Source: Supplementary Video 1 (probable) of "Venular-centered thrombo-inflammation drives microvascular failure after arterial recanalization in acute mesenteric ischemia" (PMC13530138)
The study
The authors clamp the superior mesenteric artery of anaesthetised C57BL/6J mice for 1 h, remove the clamp for 1 h, and film small vessels of the exposed mesentery. Sham mice have the abdomen opened without clamping.

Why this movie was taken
It belongs to a set following blood cells in paired mesenteric arterioles and venules. The file has no individual caption and the frames carry no time or condition label; it may be the recording before clamping or a sham mouse, but this is unsure. It is a single-panel greyscale view from a fluorescence macroscope. The label is most likely rhodamine 6G, injected intravenously, which marks platelets and leukocytes (bright); neither dye nor vessel types are labelled in the frames. The paper describes 10 s recordings; the frame interval is not stated. 51 frames. Scale bar 100 µm.

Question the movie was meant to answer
How do labelled blood cells behave inside these vessels and along their walls, and does this differ between vessels or change over the recording?

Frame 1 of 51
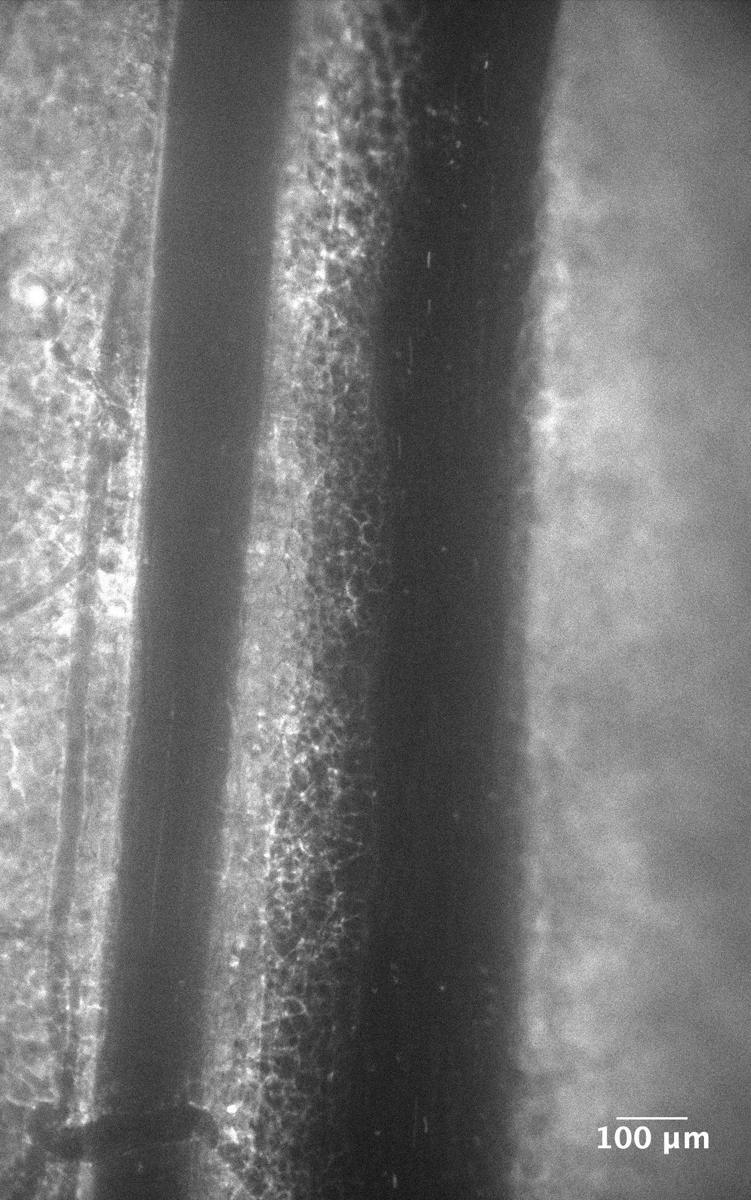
The mesentery carries blood to and from the gut in paired vessels embedded in fat, and two such trunks run side by side here. The narrower, roughly 160 µm across with a crisp wall, is probably the arteriole; the wider, about 200 µm, is probably its venule. Adipocytes pack the space between them, their unstained lipid droplets leaving a honeycomb of labelled cytoplasm and membrane, while finer vessels run alongside and cross. The lumens look dark because red cells lack the mitochondria that retain rhodamine 6G (if that is the dye) and their haemoglobin absorbs light, so only leukocytes and platelets should stand out.

In healthy vessels, platelets pass without sticking and a few leukocytes roll along venular endothelium using selectins. Ischemia-reperfusion is known to activate that endothelium, promoting firm adhesion and platelet aggregation, which is what this set of recordings tests.

Both trunks appear open and perfused. In the wider vessel, labelled cells appear as short streaks, having moved during the exposure, and as compact dots that are slower, perhaps near the wall. The narrower vessel shows only faint, longer streaks, suggesting faster flow. No thrombus or layer of leukocytes lines either wall, although one frame cannot separate rolling from adherent cells, or show flow direction.

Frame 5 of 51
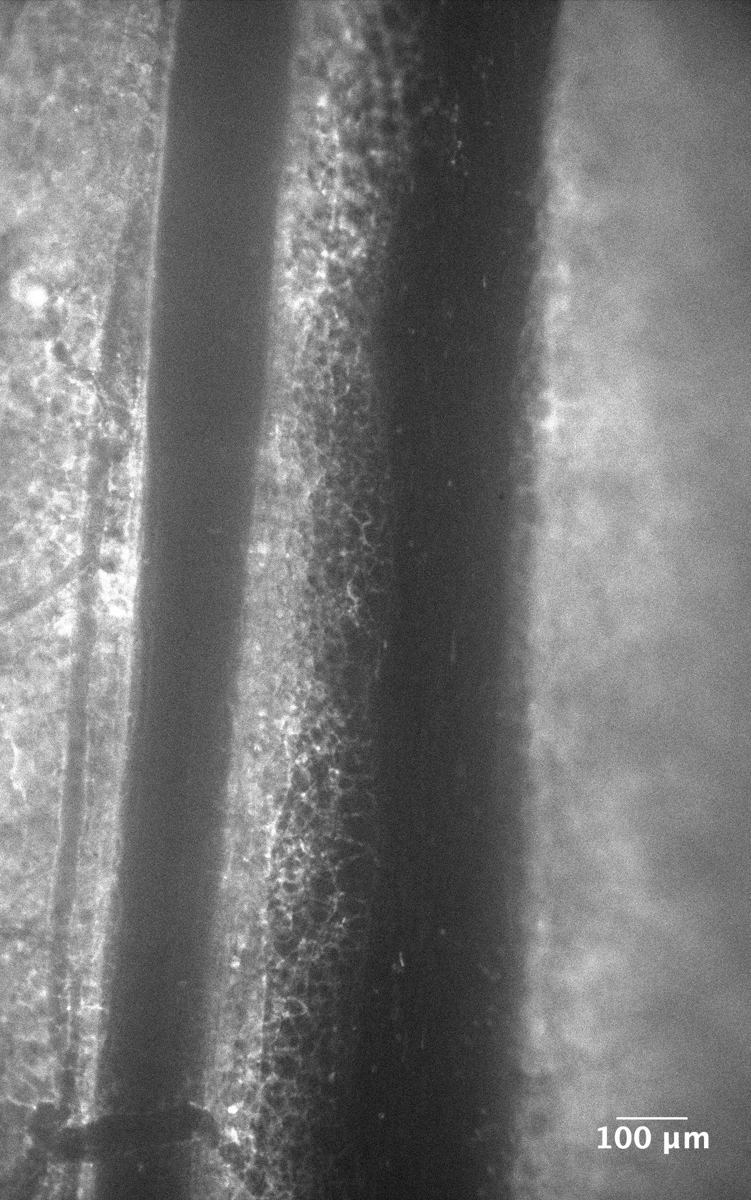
Blood keeps flowing through the wider vessel, and its labelled cells now sort into populations moving at different speeds. A pair of streaks keeps its spacing while shifting roughly 80 µm in one frame, away from the end where a small vessel crosses the narrower trunk. If 51 frames span 10 s, that is about 0.4 mm/s, plausible for cells carried in the slower plasma layers of a venule.

More than a dozen compact cells already creep the same way, mostly by about 5–15 µm per frame, and most of them lie toward the two ends of the visible segment. This fits selectin-mediated rolling, in which bonds form at the leading edge and break at the rear, though five frames give only short tracks. Other dots hold their positions: some cluster at the downstream end, others sit upstream near the adipocyte-side edge and near the opposite wall. They may be adherent leukocytes or platelets, or cells in the overlying tissue.

The narrower vessel yields no trackable cells, only faint long streaks, consistent with faster flow. Neither trunk visibly changes calibre, and no aggregate grows.

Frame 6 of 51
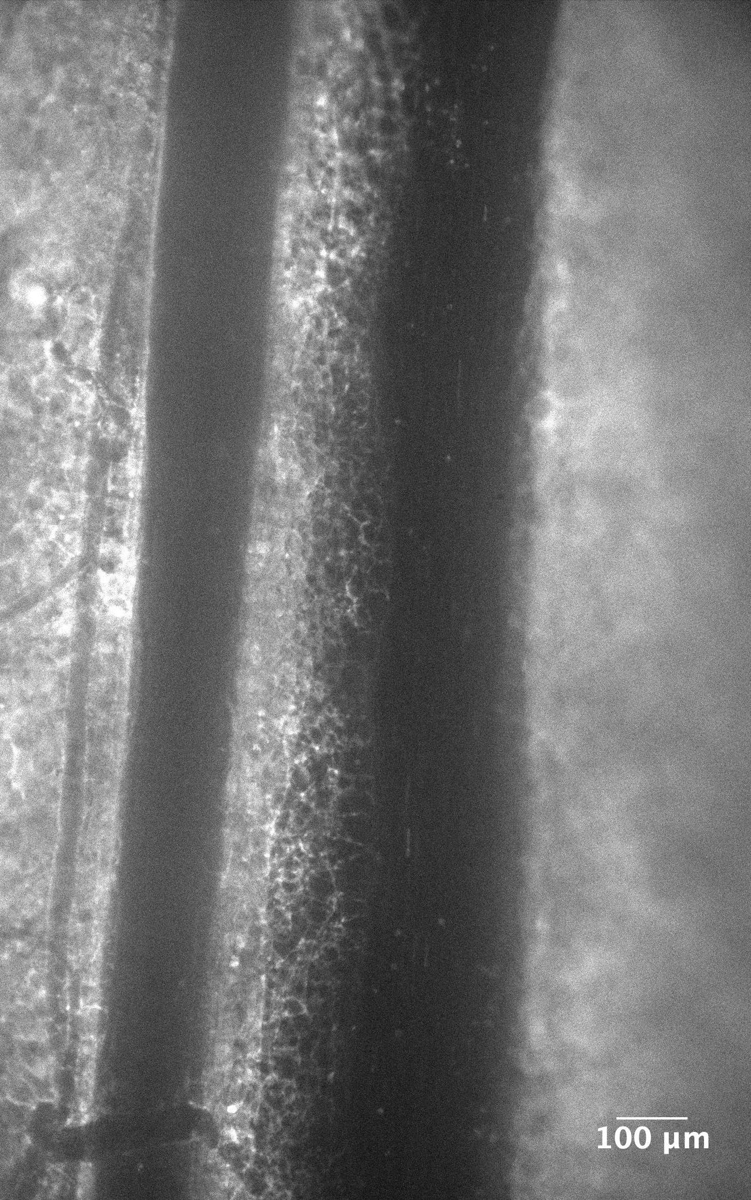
Leukocytes are probably rolling along the wall of the wider vessel while other labelled cells pass in faster blood. Several compact cells each advance about 8 to 16 µm in one frame, all in the flow direction already noted. At the provisional 0.2 s per frame, that is roughly 40 to 80 µm/s, within the range known for selectin-dependent rolling in mouse venules. A midstream cell moves about 36 µm; since the view projects the lumen's depth, it could be rolling on the wall facing the lens or skimming close to it. Meanwhile a short streak near the opposite side shifts nearly 100 µm, and longer streaks mark cells moving faster still.

This spread of speeds is expected where flow slows toward the endothelium and selectin bonds brake some cells further, and it supports calling this vessel the venule. Sustained rolling needs longer tracks to confirm. The dots at the downstream end persist without forming a visible aggregate, and the narrower vessel still shows no rolling.

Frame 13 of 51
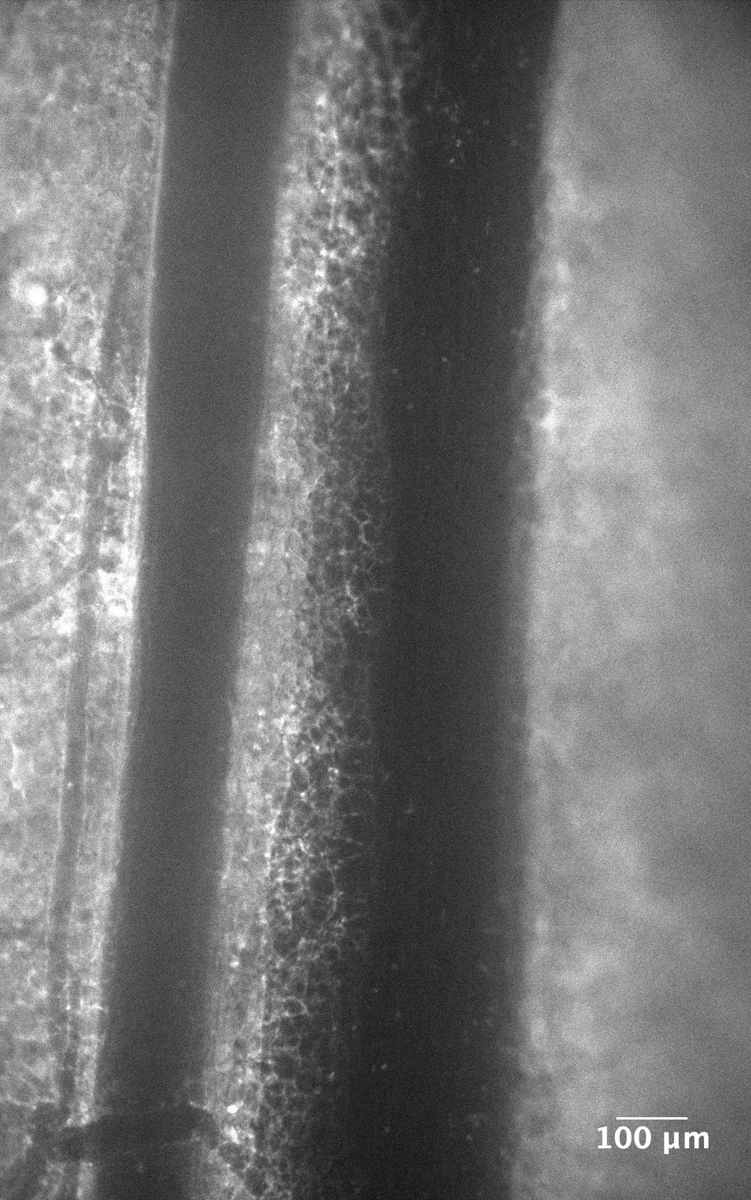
Labelled cells in the wider vessel, the presumed venule, continue to split into free-flowing and wall-braked groups, and one free cell can now be followed as it slows. It travels as a short streak of about 170 µm per frame from frames 6 to 9, roughly 0.85 mm/s at the provisional 0.2 s per frame, then about 190, 125 and 90 µm over the next three steps, on the same line and with similar brightness. It has probably drifted into slower plasma near the wall at the downstream end.

Meanwhile a compact cell downstream creeps about 5 µm per frame over frames 11 to 13, near 25 µm/s, consistent with slow selectin-mediated rolling. The neighbouring cluster stays fixed. Leukocyte adhesion is often defined as 30 s without movement [PMC3919751], so a 10 s recording cannot confirm it.

From frame 11 a faint compact body also creeps along the adipocyte-side wall of the narrower vessel, about 10 µm per frame, in the opposite direction to the venular cells. Opposed flow supports an arteriole–venule pair, and the slow body could be a cell tethered briefly to the arteriolar wall or one in a fine vessel over it.

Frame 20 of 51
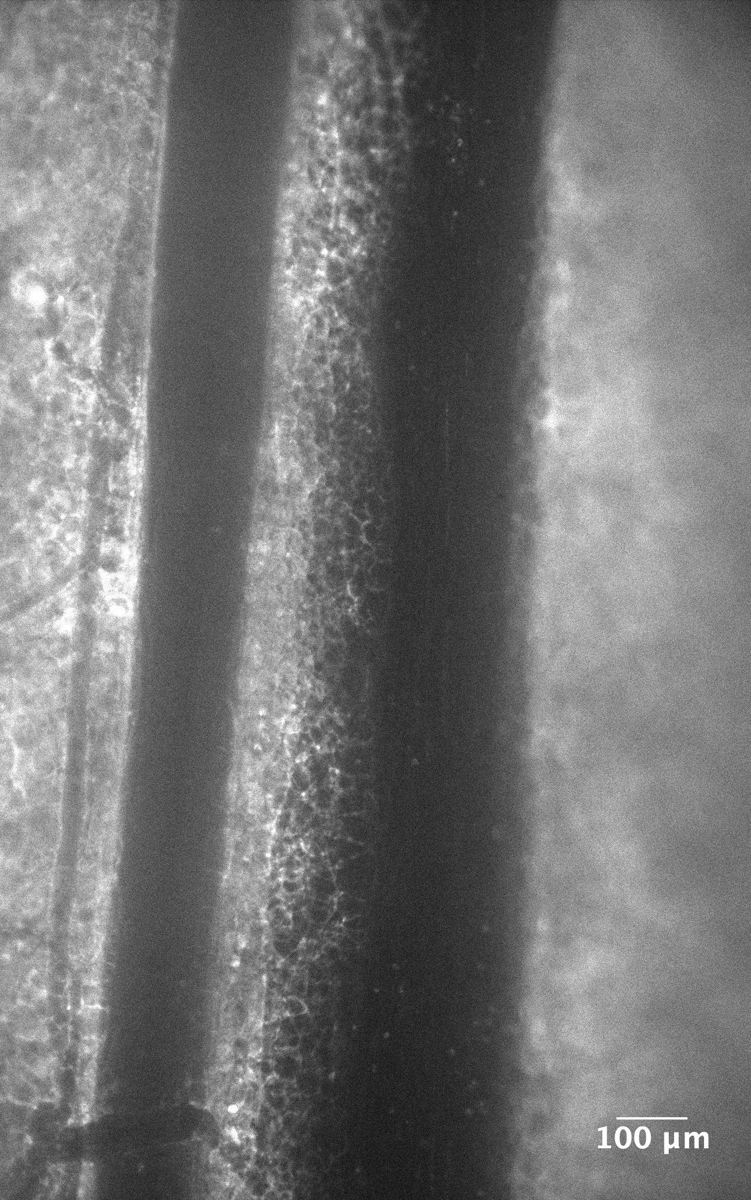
Leukocytes are rolling in number on the endothelium of the wider vessel, and longer tracks now support this better than the earlier single steps. About twenty compact cells can be followed at once, each travelling roughly 17–75 µm over frames 13–20, or about 12–55 µm/s at the provisional 0.2 s per frame. All keep their lanes toward the same downstream end while freely carried cells smear into streaks. Cells merely drifting along the wall should go faster, so adhesive braking, probably by selectins, is the better explanation. One roller's steps can range from about 1 to 17 µm per frame, and neighbours do not speed up together, which favours bonds forming and breaking over a shared flow pulse.

Held cells also let go. One upstream cell near the opposite wall, motionless through frame 13, creeps 2–6 µm per frame and by frames 19–20 moves about 20 µm per frame. A dot within the downstream cluster also starts to creep, about 17 µm by frame 20; the rest of the cluster stays fixed.

In the narrower vessel, the slow body keeps moving opposite to venular flow. A second appears abruptly near the outer wall at frame 14, moves about 60 µm the same way and is gone after frame 18, as a short-lived tether from fast flow would look.

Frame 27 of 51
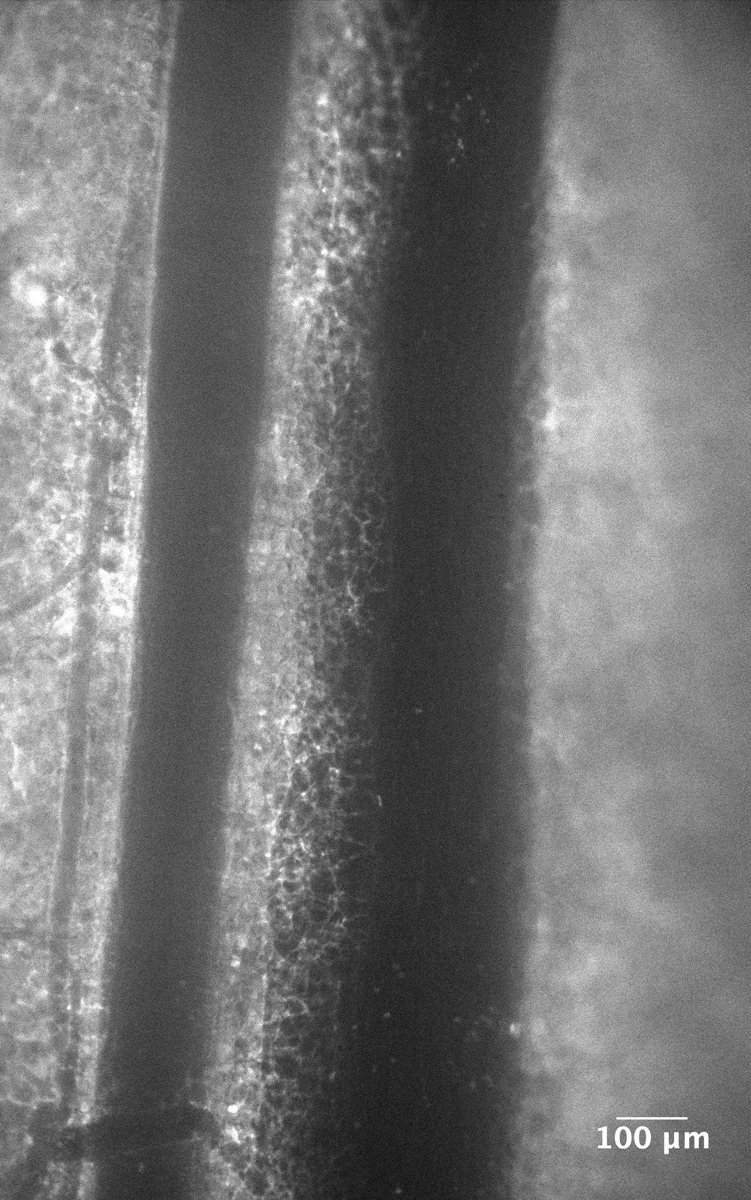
Leukocytes are most likely still rolling in the presumed venule, and a free cell near the wall now shows how strongly they are braked. From about frame 23 to 27 a short streak follows the adipocyte-side edge at roughly 70 µm per frame, near 0.35 mm/s at the provisional 0.2 s per frame. A compact cell at the downstream end covers about 88 µm over the whole interval, near 60 µm/s, and the upstream cell that had let go now rolls at about 20 µm per frame. Selectin bonds probably explain much of that gap, although the cells may lie at different depths.

Rollers passing the fixed downstream cells make the cluster look fuller around frames 21–23, then thinner again. The cell that left it keeps creeping away, while a core of about six stays put.

A bright body, sometimes resolving into two parts, enters along the opposite wall at frame 24 and covers about 175 µm by frame 27, near 0.3 mm/s. It is probably a leukocyte pair or small platelet clump, moving too fast to be adherent.

In the narrower vessel, the first slow body is lost after frame 21. Another appears by the adipocyte-side wall at frame 22, slips about 20 µm the same way and fades by frame 25.

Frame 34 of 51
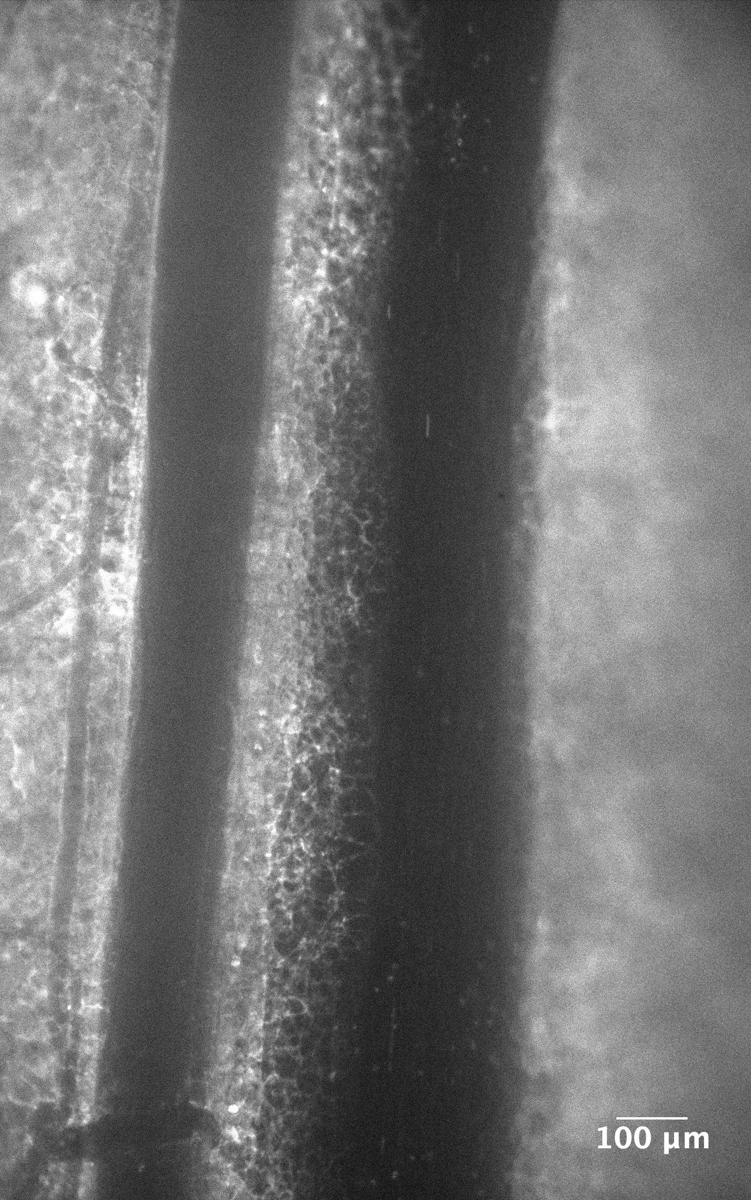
The bright body stays in transit along the far wall of the venule: it moves about 50 µm by frame 28, then about 70, 110 and finally 120–140 µm per frame, still in two close parts at times. A leukocyte pair or small platelet clump carried near the wall fits this; nothing suggests capture, and its gain in speed suggests it moved into faster blood.

Near the adipocyte-side edge, what appears to be the same free cell as before continues downstream, averaging about 100 µm per frame (roughly 0.5 mm/s at the provisional 0.2 s). A midstream cell, if tracked correctly, slows from about 245 to 140 µm per frame between frames 31 and 34, and its streak shortens in proportion. Because the far-wall body speeds up and the edge cell hardly slows, a drift into a slower plasma layer explains this better than a drop in whole-vessel flow.

Meanwhile about twenty compact cells keep rolling; a few upstream advance only about 5 µm per frame or less over frames 31–34, consistent with slow selectin-mediated rolling or brief pauses. The fixed downstream cluster does not grow, and no slow cell is seen in the narrower vessel in this interval.

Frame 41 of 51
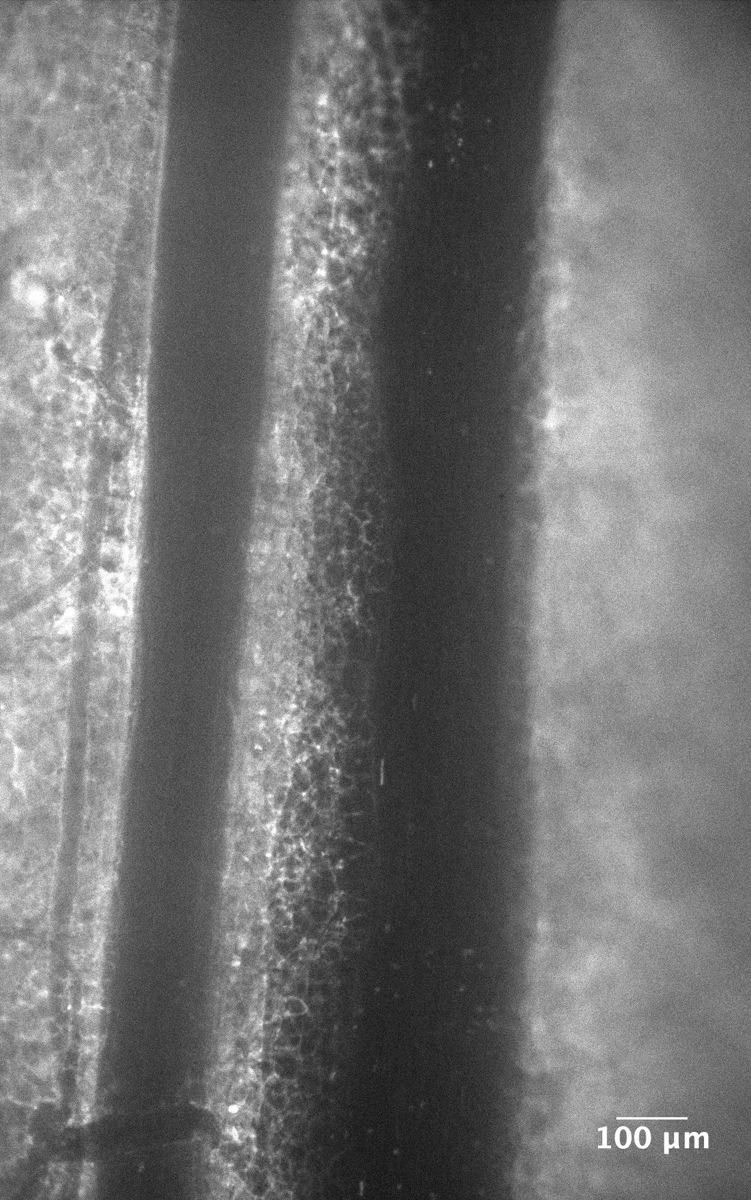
A labelled cell in the presumed venule is probably leaving free flow and approaching the endothelium, the step that precedes capture and rolling. The midstream cell that was already slowing falls to about 80 and then 40 µm per frame by frame 36. It recovers to between about 45 and 80, then drops to roughly 35 µm by frame 41 (0.17 mm/s at the provisional 0.2 s), reaching the fixed downstream cluster. It is still faster than most rollers, so brief selectin tethers or slow near-wall plasma could each explain it.

A general drop in flow fits poorly. The bright far-wall body runs on at about 120 µm per frame and leaves the field after frame 39, having covered about 1.5 mm since frame 24 without being captured, and another cell on the adipocyte side speeds up from about 90 to 140 µm per frame.

Near the opposite wall, a faint compact cell advances about 16 µm per frame over frames 37–41, and a midstream one about 8 µm over frames 39–41, two of many slow cells consistent with rolling. The cluster has not visibly grown, and the narrower vessel shows faint long streaks but no clear slow cell.

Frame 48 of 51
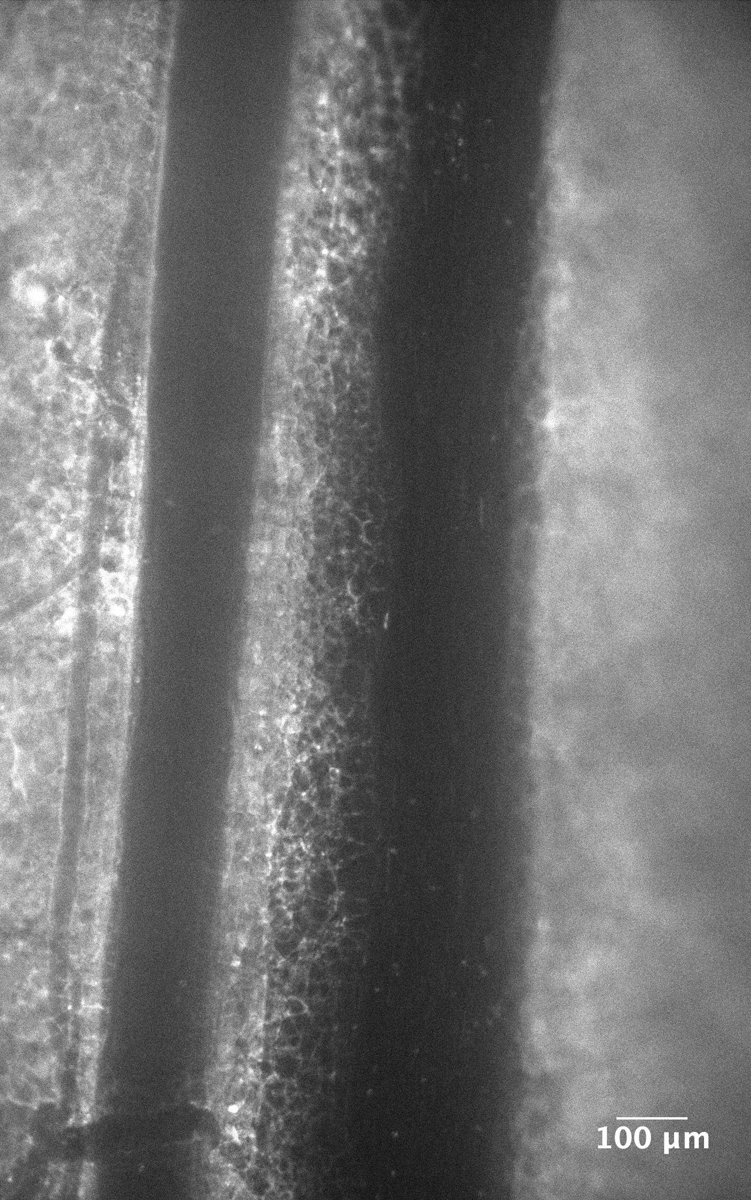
Cells carried near the wall of the presumed venule can be slowed without being captured. One cell follows the adipocyte-side edge at about 140 µm per frame, slows to roughly 100 and then 70 µm around frames 45–47, and recovers to about 90 by frame 48. Its streak is shortest when it is slowest. A free cell closer to the opposite wall meanwhile keeps about 150–165 µm per frame, so whole-vessel flow has not fallen; a drift into slower plasma, or a transient selectin tether, could each explain the dip. An earlier edge cell reaches about 170–220 µm per frame, then drops to about 145 as it leaves the downstream end.

The slowing midstream cell can be followed into the cluster, taking steps of about 23, 16 and 36 µm. A fixed cell there brightens only in frame 44, as the two overlap, and by frame 45 looks as before, so the newcomer did not stay; it passed on or left focus. Near the opposite wall, a compact cell continues at about 17 µm per frame, extending its rolling track.

In the narrower vessel, a bright cell appears abruptly against the outer wall at frame 47 and creeps 8 µm by frame 48, opposite to venular flow, as if just tethered out of the fast stream.

